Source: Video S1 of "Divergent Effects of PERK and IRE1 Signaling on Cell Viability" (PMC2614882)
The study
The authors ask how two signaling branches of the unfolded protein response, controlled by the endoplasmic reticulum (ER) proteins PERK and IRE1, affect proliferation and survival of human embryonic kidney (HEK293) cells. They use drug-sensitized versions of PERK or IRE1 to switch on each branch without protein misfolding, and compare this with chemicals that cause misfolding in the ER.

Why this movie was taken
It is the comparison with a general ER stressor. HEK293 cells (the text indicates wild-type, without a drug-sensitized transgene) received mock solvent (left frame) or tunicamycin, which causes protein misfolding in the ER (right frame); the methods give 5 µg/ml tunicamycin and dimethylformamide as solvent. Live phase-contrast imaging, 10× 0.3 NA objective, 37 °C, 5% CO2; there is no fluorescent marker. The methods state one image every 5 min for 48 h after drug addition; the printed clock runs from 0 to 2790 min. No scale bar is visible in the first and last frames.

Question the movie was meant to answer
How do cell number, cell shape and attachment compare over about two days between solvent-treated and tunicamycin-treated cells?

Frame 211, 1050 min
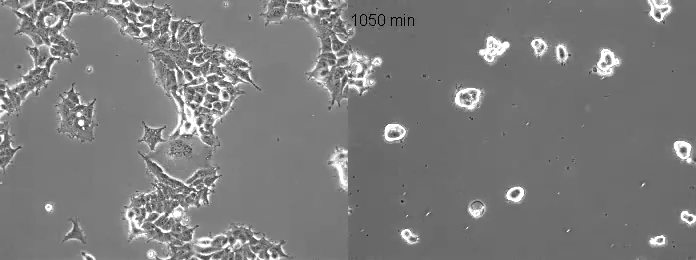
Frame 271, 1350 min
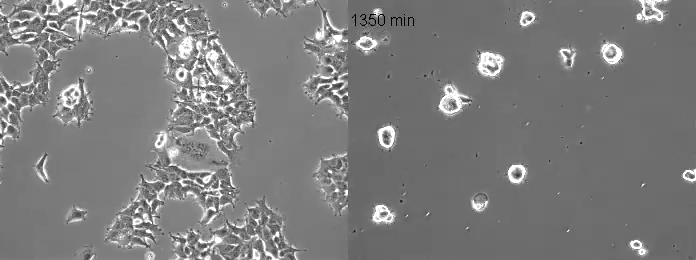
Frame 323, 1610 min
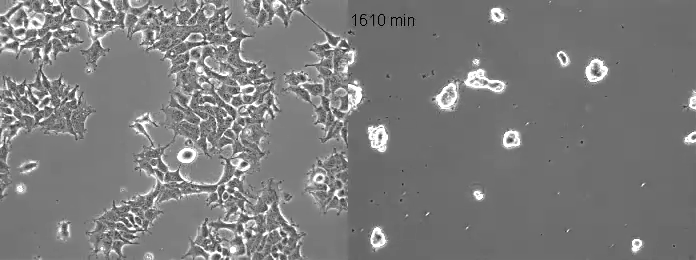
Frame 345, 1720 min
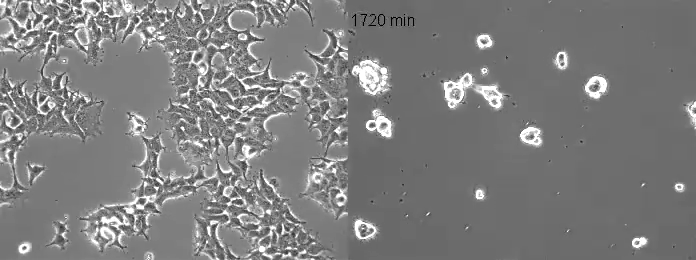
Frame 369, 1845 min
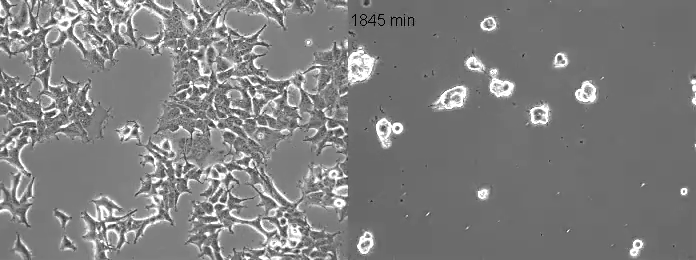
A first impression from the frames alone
A very broad granular cell rounds for over three hours and re-spreads with no visible daughters. Seen: an unusually wide, granular, flat cell bridges the neck by about 1030 min, retracts at about 1480, stays a large bright ball or lobed body until about 1700, and a broad granular area lies in the same place to 2790 min. Other divisions in this field took roughly 30 to 70 min of rounding and gave two equal daughters that flattened. Known: a cell can exit a prolonged mitosis without dividing (slippage) and become polyploid. Inference: this may be a giant polyploid or multinucleate cell attempting mitosis in an untreated culture. Against this, the neighbours pulled the neck apart just beforehand, so it could have rounded simply by losing grip. Its identity is nearly certain through the rounding but less secure after re-spreading among neighbours.

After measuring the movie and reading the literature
One giant cell seems to fail division twice
In the solvent-treated culture, one oversized human kidney cell pinched into about four pieces, of which three appear to have merged again within about two hours, and roughly a day later the resulting giant cell balled up for hours and flattened again with no separate daughters seen.

Limits first: this is one lineage (1 of 1) in one label-free field. DNA content, nuclei and membranes could not be tested, and the one proxy for mitotic entry, loss of nuclear texture before retraction, did not support it.

The reported event is real. A very broad flat cell with a granular centre bridges the neck of the sheet. It retracts at frames 295-297, is a compact ball from about frame 305 to 332, becomes lobed at 333-341 and spreads again from 342, about 230 min in all. Five hand-picked clean divisions in the field were round for 25-80 min, with balls of 91-153 px against 268 px. No daughter is seen leaving, and a broad granular disc persists. There are no cuts.

The first reader missed an earlier event. Traced back, the cell was a ball of about 207 px at 50-80 min that became lobed and opened into about four pieces with bright boundaries. Between 180 and 225 min the boundaries of three pieces vanish, leaving one broad cell; the top piece appears to stay separate. The cell keeps one outline for about 20 h and rounds as one body about 24.5 h after its first rounding.

The best explanation is a polyploid or multinucleate cell whose multipolar cleavage regressed and whose next, slower mitosis also gave no separate daughters. Mitosis, ploidy and true merging are inferred, and the cause is untested. Loss of grip explains the fast retraction but not two hours as a ball, lobing and the earlier event. Overlap instead of merging, and a hidden daughter, are unlikely but not excluded. Neither trait is unique: three other balls measured 199-242 px, and a smaller cell stayed round about 200 min. The first round phase was of ordinary length.

The other movies gave 0 of 2 repeats, from a limited check. The source paper prints a broad cell at this neck in Fig. 3A without comment; the passages and figures read concern cell number and death. The components are known: multipolar mitosis in HEK293, cytokinesis failure during or after tripolar mitosis, and later abnormal divisions of polyploid cells. What remains new is one timed lineage joining both failures. H2B and membrane markers would decide.

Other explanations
Each figure is a separate judgement; they overlap and do not sum to 100%.
1. Second rounding was loss of grip as neighbours pulled the neck (about 15%). For: stretched neck, fast retraction (frames 295-298), unsupportive texture test. Against: over 2 h as a compact ball, then lobing and re-spreading, after an earlier similar event.
2. Slippage without anaphase in the second event (about 25%, a sub-case of the main explanation). For: very long rounding, no daughters. Against: lobed phase at frames 333-341. Phase contrast cannot decide.
3. The first division's pieces overlapped rather than merged (about 15%). For: thin cells lose bright edges. Against: one outline for about 20 h, then one ball.
4. Daughters of the second event escaped unseen (about 15%). For: dense neighbours. Against: none in consecutive frames; the broad granular disc persists.
5. Unrelated neighbours fused (about 5%). Against: the pieces trace back to one ball.
6. Splice or drift artefact (under 1%).

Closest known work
Nearest in cell type: PMC2289843 (passages opened). HEK293 with about 1% multipolar mitoses, mostly tri- or tetrapolar, longer mitosis, and H2B-GFP films including a tetrapolar metaphase giving three daughter nuclei. Same cell line and division type; the passages read do not describe pieces re-merging or the next division.
Nearest in sequence: PMC13325660 (passages opened). Spontaneous tripolar mitosis with cytokinesis failure during or after it, giving polyploid cells, confirmed by live imaging and DNA data; other cells, including MCF10A.
PMC6721694 (opened): untreated cancer cells show rare slippage, cytokinesis failure (0.3-0.4%) and fusion (0.2-0.4%), and the polyploid cells often divide multipolarly.
PMC9957731 (passages opened): repeated endomitosis, including restitution multipolar endomitosis, in giant ovarian cancer cells.
PMC13267767 (passages opened): multipolar segregation over successive divisions in HCT116 after induced doubling.
PMC13047055: abstract only, daughter re-coalescence in engineered mouse cells.
Left as new: only a timed single lineage, in solvent-treated HEK293, with both failures about 24.5 h apart.

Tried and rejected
An automatic nuclear-texture test locked on to the wrong object; with hand positions it gave no consistent fall, so envelope breakdown is not claimed. Flood-fill area failed in 1 of 4 frames and leaked into the background in another. Ranking round objects in other movies gave mainly clumps or cells around vacuole-like or debris bodies among those viewed. The long rounding at frames 424-464 was examined as a second case but its fate is not secure; neither are those of the balls at 261-270, 401-411 and 466-474. None is counted.

